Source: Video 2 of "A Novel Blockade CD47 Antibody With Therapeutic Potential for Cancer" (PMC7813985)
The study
The authors made a mouse monoclonal antibody, 2C8, against human CD47, a surface protein on tumour cells that binds SIRPα on macrophages. They tested it in cell culture and in mice carrying human lymphoma cells.

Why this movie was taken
It belongs to the in vitro phagocytosis assays. Macrophages (red) are cultured with tumour cells labelled with the dye CFSE (green) and imaged on a high-content screening system. The movie has no caption of its own. The text cites only a Supplementary Video 1, for mouse macrophages with human Raji B-lymphoma cells and 2C8, so the same cell types are likely here but not confirmed. It is not stated whether this well received 2C8, the comparison CD47 antibody B6H12.2, a control antibody (anti-CD19) or none. The assay incubation was 2 h at 37°C; the movie's duration and frame interval are not given. Single panel, about 100 frames; no clock or scale bar is visible in the frames checked.

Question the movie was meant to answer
How do the macrophages and the tumour cells behave towards each other over time under the treatment used?

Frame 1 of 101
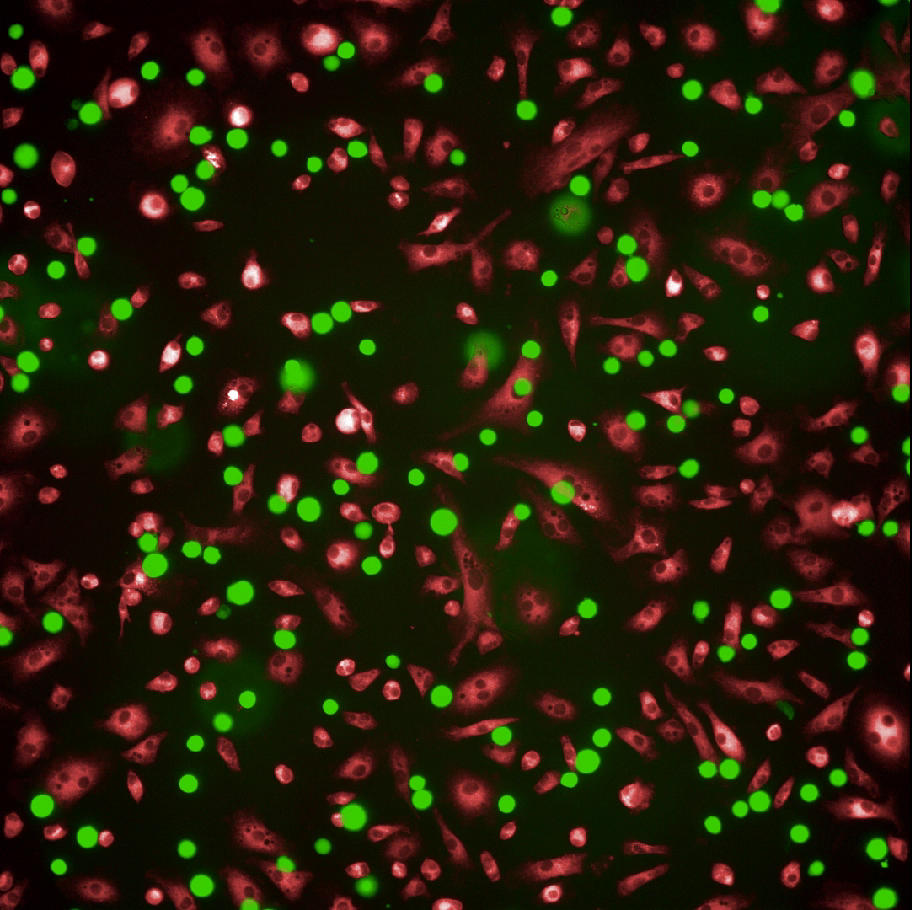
The system sets a macrophage's decision to eat or spare against a tumour cell's "don't eat me" signal. From other work, CD47 on the tumour cell engages SIRPα on the macrophage, which recruits SHP-1/SHP-2 phosphatases and holds back the actomyosin activity that drives engulfment. An antibody such as 2C8 can remove that brake by blocking CD47, and its Fc end may also engage Fcγ receptors as an "eat me" signal. The well's treatment is not stated, so any uptake cannot yet be assigned to 2C8.

The macrophages have attached and are a mixed population: some are broad and flat, some spindle-shaped and polarised as migrating cells are, others compact and rounded. Several large ones contain dark vacuoles, and a few appear to have more than one nucleus. The tumour cells, probably Raji, are smooth, round and filled with CFSE, as expected of intact, non-adherent lymphoma cells; a few blurred ones probably still float above the layer.

Encounters have begun, since many tumour cells already abut macrophages, but most keep their full round outline. A few overlie macrophage bodies, including one on a long, spread cell near the centre. They could be engulfed or merely resting on top; one frame cannot decide. Contact is not yet phagocytosis.

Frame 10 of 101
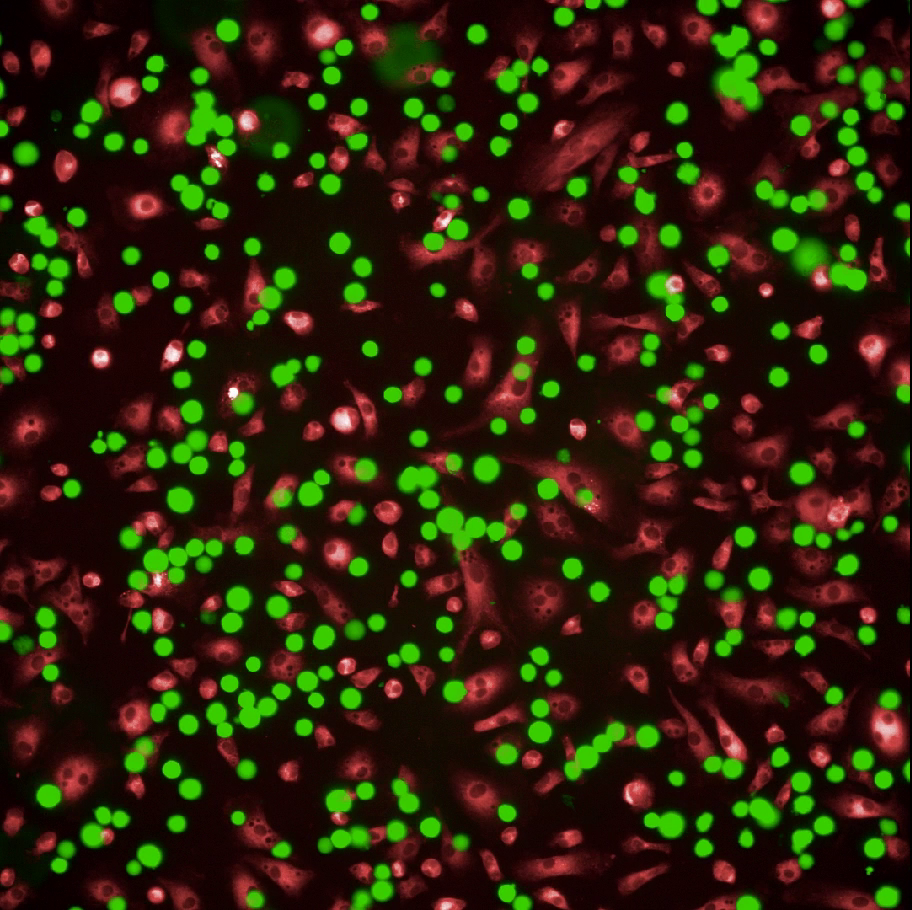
The tumour cells are still settling onto the macrophage layer, so encounters are multiplying faster than any visible killing. Intact CFSE-filled cells have more than doubled in number, while large blurred discs, cells well above focus, keep appearing and fading as more sharp, round cells accumulate. Sedimentation explains this better than division: the macrophages have barely moved, so the interval is probably too short for a cell cycle. My earlier "few" floating cells underestimated the supply.

Arriving cells form chains and clumps, including a group at one end of a long macrophage in the lower centre. B-lymphoma cells often stick to one another in culture; antibody cross-linking or chance landing could also contribute, so clumping does not reveal the treatment.

Most macrophages keep their shape and place, without an obvious phagocytic cup. More tumour cells overlie them, but nearly all remain round and bright. The system is therefore mainly gaining contacts; engulfment is not yet demonstrated.

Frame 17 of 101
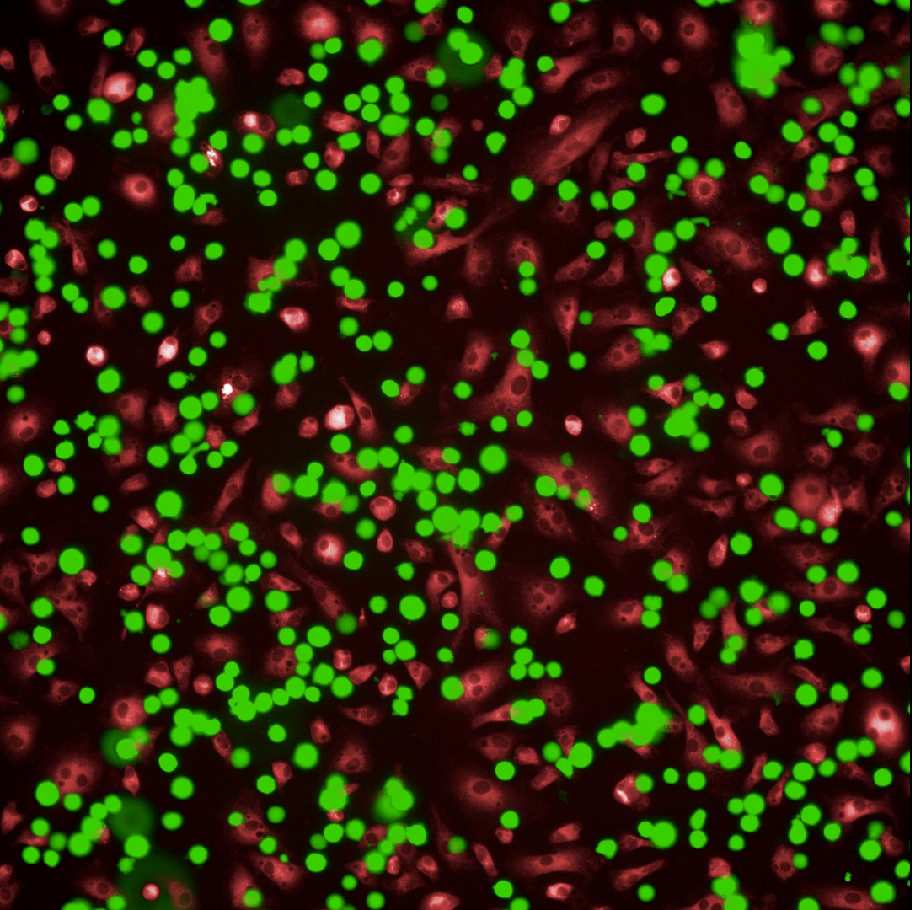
Individual macrophages are now starting to respond to contact, while settling tumour cells keep enlarging the supply. One teardrop-shaped macrophage, left of centre in the upper half, becomes broad and angular over successive frames as tumour cells gather on and beside it. This is probably actin-driven spreading at the contact, a possible prelude to engulfment, though ordinary migration could look similar. The tumour cells touching it remain bright, and no closed cup or completed uptake is visible.

A few tumour cells have also lost their round outline: one beside a macrophage at upper left becomes a curved comma, and another farther down, in a cluster, is drawn out. Macrophages may be pulling or nibbling them (trogocytosis), but lymphoma-cell crawling or early death could also bend them.

Several clumps have grown, probably by cells landing or drifting together and sticking. Most tumour cells remain whole, so release of the CD47 brake is still unproven.

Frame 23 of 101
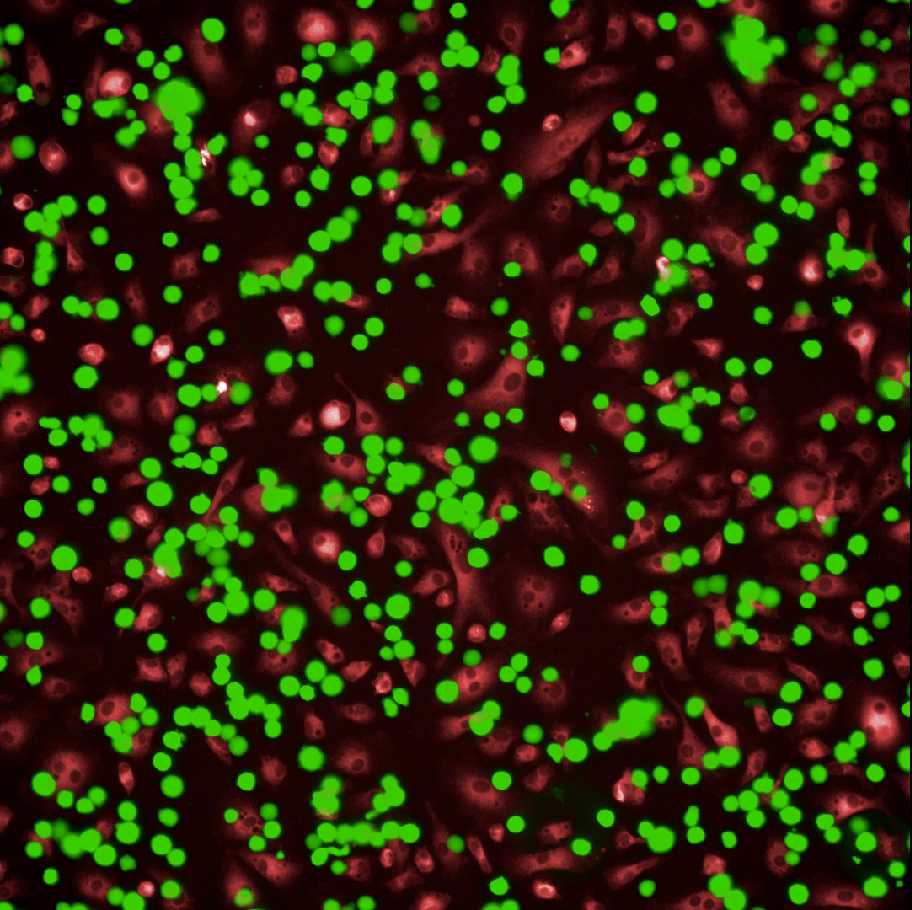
Contacts between macrophages and tumour cells are being rearranged rather than resolved into uptake. The angular macrophage left of centre in the upper half has stretched into a flatter band, while the tumour cells that lay across it now line up mostly along its edge, still bright. It is probably remodelling its actin and handling its neighbours, but it has not enclosed them. At the long macrophage in the lower centre, the tumour cluster has shifted partly off one end, exposing a vacuole-rich body, so some contacts seem loose and reversible.

Tumour cells also reorganise among themselves: a ragged cluster at upper left packs into a rounded mass, and others form a row near the bottom. Homotypic adhesion and lymphoma-cell motility could explain this without macrophage action.

Fewer blurred cells remain above focus, so settling is probably slowing. In the right upper half, tumour cells now overlap a compact macrophage, a candidate for uptake, but stacking looks the same in this view.

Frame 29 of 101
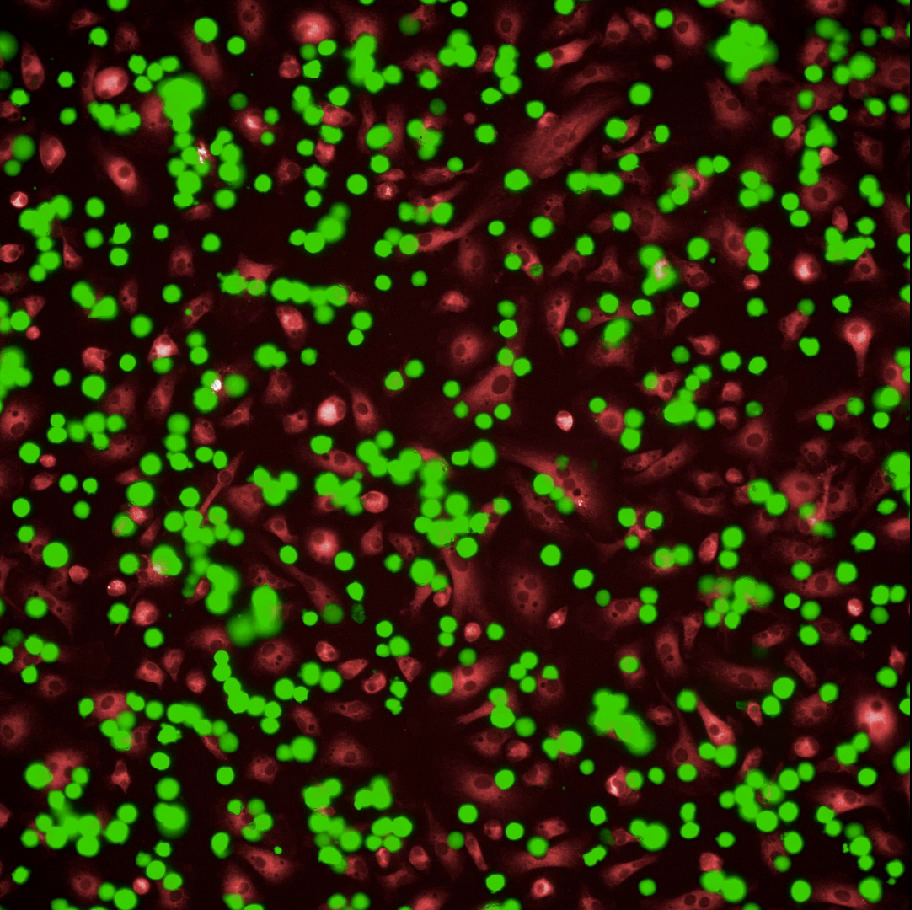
One macrophage now eats a CFSE-labelled cell. In the upper centre, a dim, mottled tumour cell sinks into focus beside a vacuolated macrophage; within about four frames the macrophage extends to it, cups it, and by the end its label rings the cell on all sides. Meeting, cup and closure in sequence make this engulfment rather than stacking. The prey looked abnormal before contact, so it was probably dead or dying and displayed its own "eat me" signals. A bright, intact tumour cell touching the same macrophage throughout is left alone, so this uptake need not mean that the CD47 brake is off.

Elsewhere, tumour cells mainly bind one another. A nearby pair lengthens the row beside the angular macrophage, which narrows to a triangle at one end. The central cluster packs tightly, then opens into a branching chain, so its adhesions are still loose. A thick, blurred clump lands below and to its left, but the number of settled cells now barely rises, so the supply is nearly spent. Near that clump one dim, speckled cell appears, probably another dying cell.

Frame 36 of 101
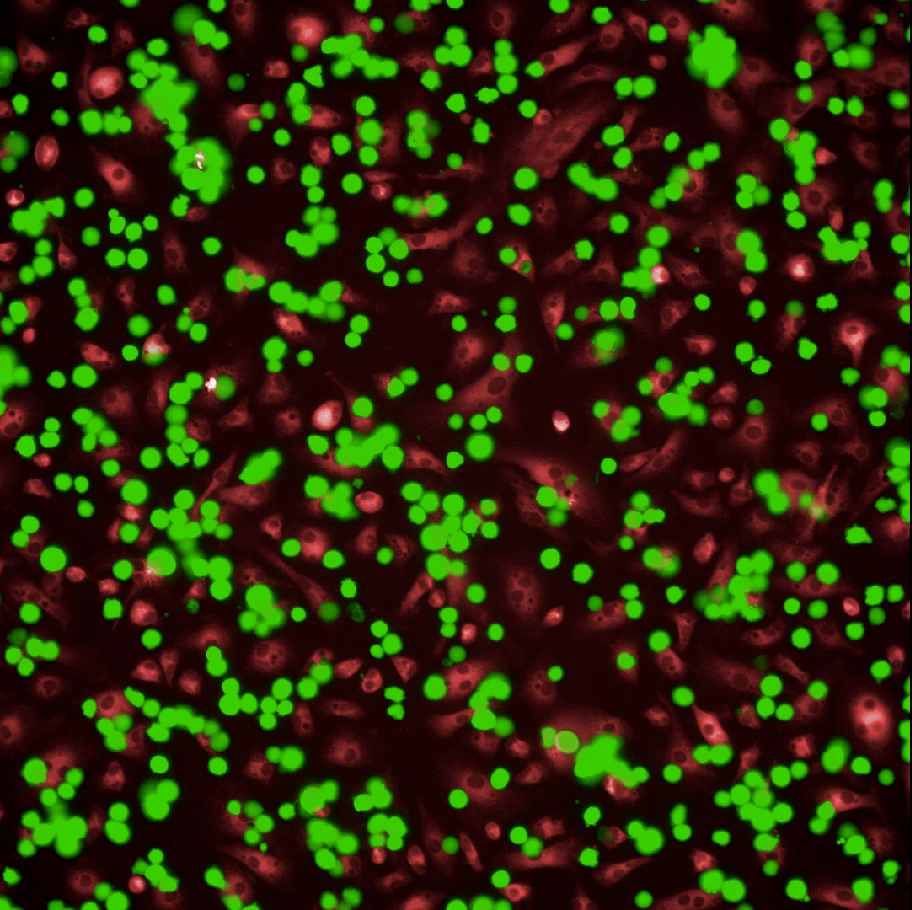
The upper-centre macrophage keeps its meal enclosed: the dim CFSE body stays in a round, macrophage-labelled pocket and moves with the cell, as a phagosome should. The bright tumour cell touching the same macrophage remains outside and whole, so recognition appears selective.

The angular macrophage also probes. A faint, thin lamella fans out beyond the tumour-cell row early in the interval, then withdraws, while its body stays on the near side.

Tumour-cell adhesions keep reorganising. Around a very bright, compact body at upper left, probably a rounded or dying macrophage, loose flanking cells close into a rosette; the central chain breaks into a tight clump and a looser group, and the blurred clump resolves into individual cells. The compact macrophage in the right upper half lies largely uncovered, so its earlier overlap was probably stacking. A small, bright macrophage left of centre holds a dimmer CFSE cell against and over its body, but that cell shifts around it and is not enclosed.

In the lower centre, a tumour cell turns pale in the last frame because a blurred, macrophage-labelled cell lies above it; this is overlap, not CFSE leakage.

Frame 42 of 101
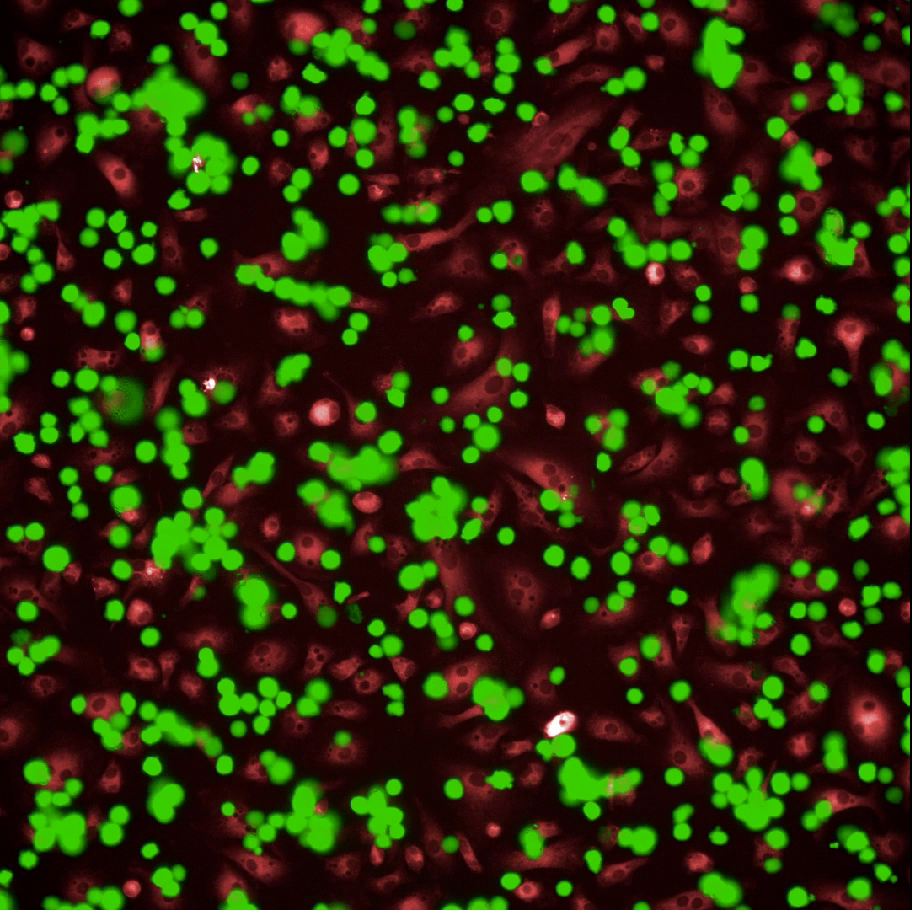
The engulfed tumour cell is being carried inward. In the upper-centre macrophage, the CFSE body moves from the leading extension toward the nucleus and begins to dim, still ringed on all sides, while the extension draws in. This fits phagosome transport and early maturation. The bright tumour cell beside it is still refused.

Tumour cells elsewhere tighten their bonds with one another. The loose central group draws into a dense rosette, a cluster at left packs together too, and the edge cells near the angular macrophage join into one nearly continuous row. Cell-cell adhesion with some lymphoma-cell motility probably drives this compaction. Below the central rosette, a spindle-shaped macrophage is now less covered, so clumping may take targets off macrophages as well as bring them together.

In the lower centre, the blurred macrophage-labelled cell drops into focus as a very bright, compact body and stays. It was therefore already floating, as a detached and probably dying cell would, and its dark interior shows no CFSE cargo. The tumour cell beneath it looks fully bright again. The dim CFSE cell left of centre lies mostly beside its bright macrophage, weakening that uptake candidate.

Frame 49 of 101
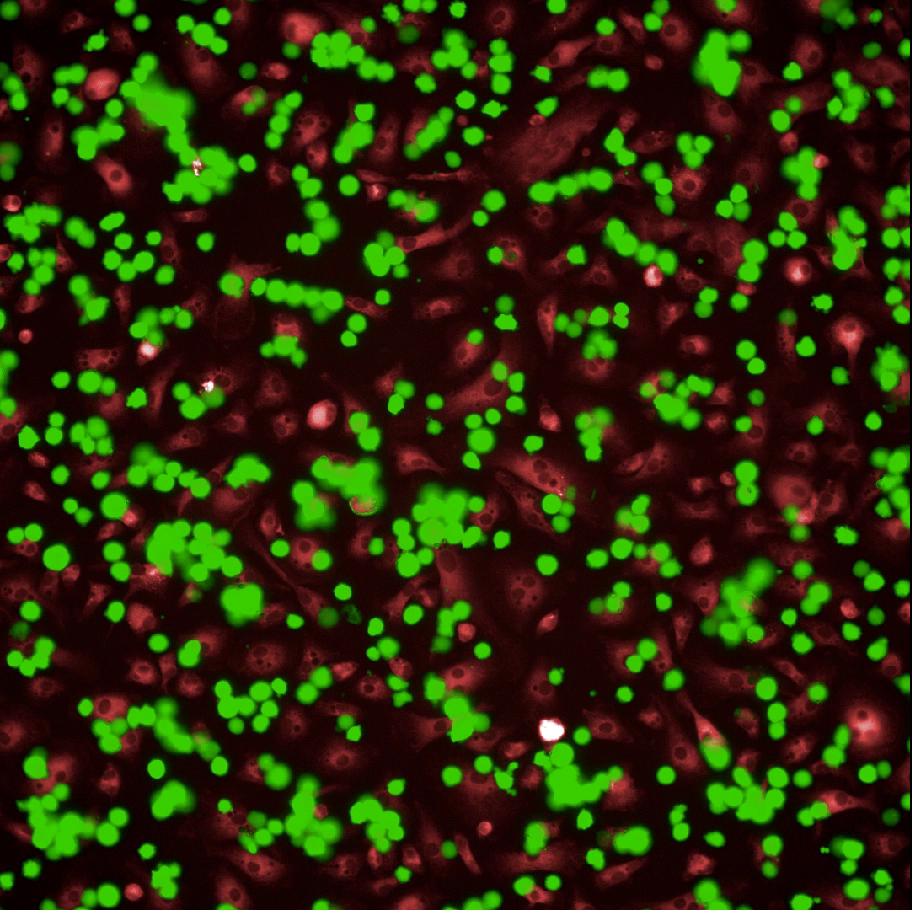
The angular macrophage left of centre in the upper half again reaches past the tumour cells beside it. Its body pushes toward a gap near one end of the row, and by the end a faint, thin veil, probably an actin-driven lamella, fans out on the far side. The cells on either side of the gap stay CFSE-bright and whole, so it appears to crawl between or beneath them without engulfing them.

The engulfed cell in the upper-centre macrophage reaches the nucleus and loses about half its CFSE signal within a few frames, much faster than general fading. Phagosomal breakdown probably explains this, though a change of depth could contribute. Its bright, intact neighbour persists outside.

Left of centre, the small macrophage separates from the dimmer CFSE cell over its body, then contracts and brightens with tumour cells against one edge; that cell moved off rather than being digested. The very bright cell in the lower centre turns from oval to round and loses its dark interior, which fits rounding or death. The central rosette loosens and broadens as neighbours join, so its compaction was reversible.

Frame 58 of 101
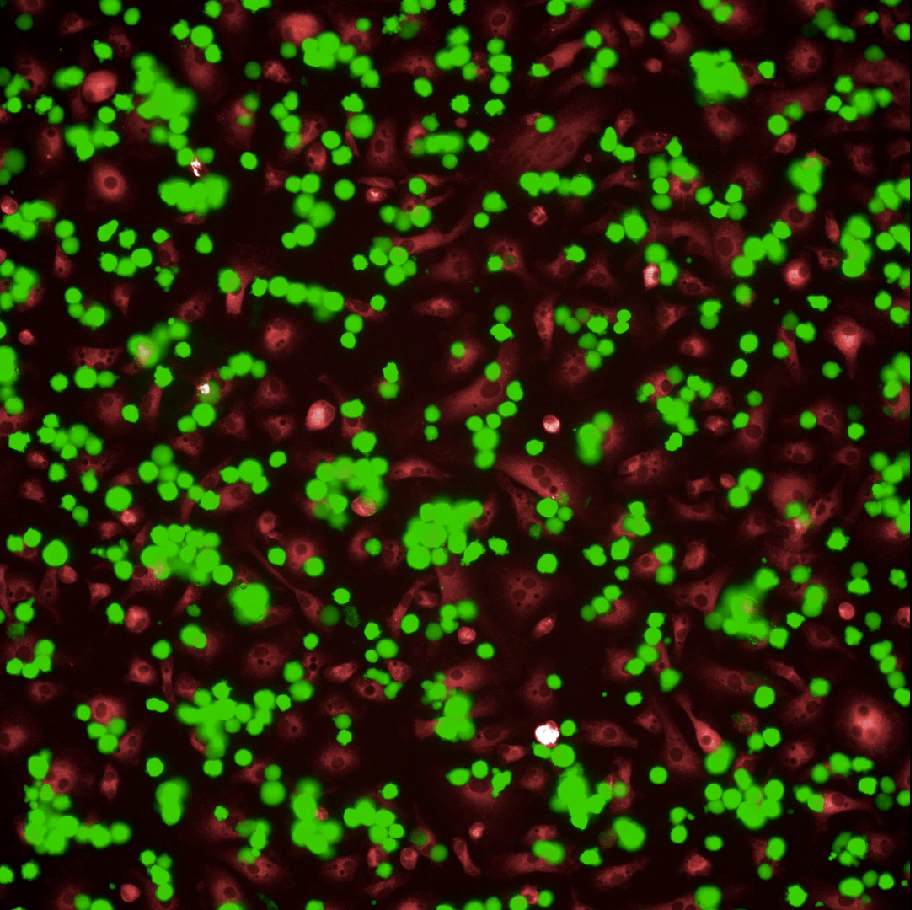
The angular macrophage left of centre in the upper half follows its veil through the gap in the tumour-cell row. Its body and nucleus slide between the flanking cells, then its far part narrows to a compact column as the veil draws in, and a faint veil reappears on the original side. This fits protrusion followed by actomyosin contraction and a change of front; the flanking cells stay bright and whole, so it explores past targets rather than eating them.

A second meal may be starting. Near the right edge, a dim, shrunken CFSE remnant that lay beside a macrophage becomes indented into its margin. In the upper centre, the earlier engulfed body remains a faint disc beside the nucleus.

Other contacts release: the upper-left rosette slips to one side of its bright central body, and a tapered macrophage at lower right uncovers a tip. The small bright macrophage left of centre becomes veiled by blurred CFSE, so tumour cells probably lie above it. A small macrophage above centre rounds, lengthens and rounds again, which suggests contraction more than death. About a quarter of single tumour cells now have knobbly outlines, from membrane blebbing or active ruffling.

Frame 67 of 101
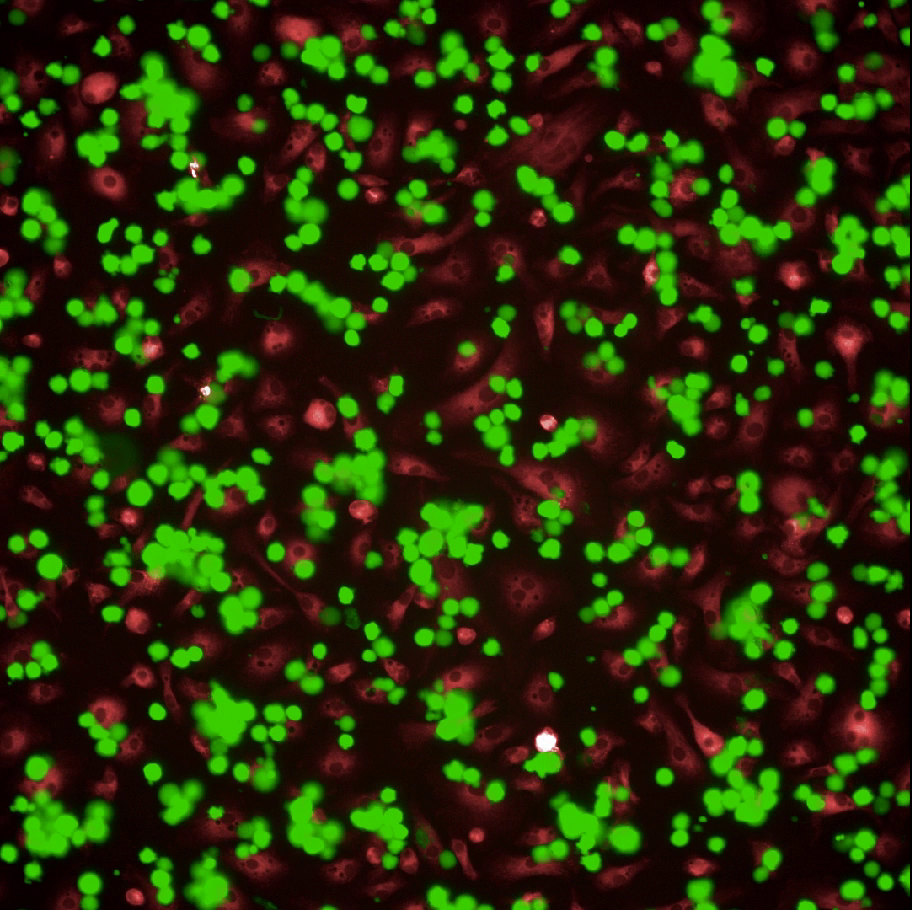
The angular macrophage left of centre in the upper half turns back. Its column on the far side of the tumour-cell row is drawn up through the gap, the nucleus returns to the original side, and the cell spreads there behind a thin veil, leaving only a tail across the row. This fits rear contraction after a switch of front. The flanking tumour cells stay CFSE-bright, so crossing was exploration and contact still does not commit it to eating them. A thin CFSE-positive thread that settles below the row curls into a hook; it may be a torn membrane strand, or simply a fibre.

Near the right edge, a macrophage wraps its dim CFSE remnant: cytoplasm advances around most of it and the two move together. Bright tumour cells piled on the same macrophage stay outside, again suggesting that damaged prey is preferred. At the left edge, a small macrophage meets another dim, mottled tumour cell.

The small macrophage left of centre loses its blurred CFSE veil, which supports overlap rather than uptake. The central rosette opens again, a clump at lower left packs more tightly, and another blurred aggregate arrives near the bottom.

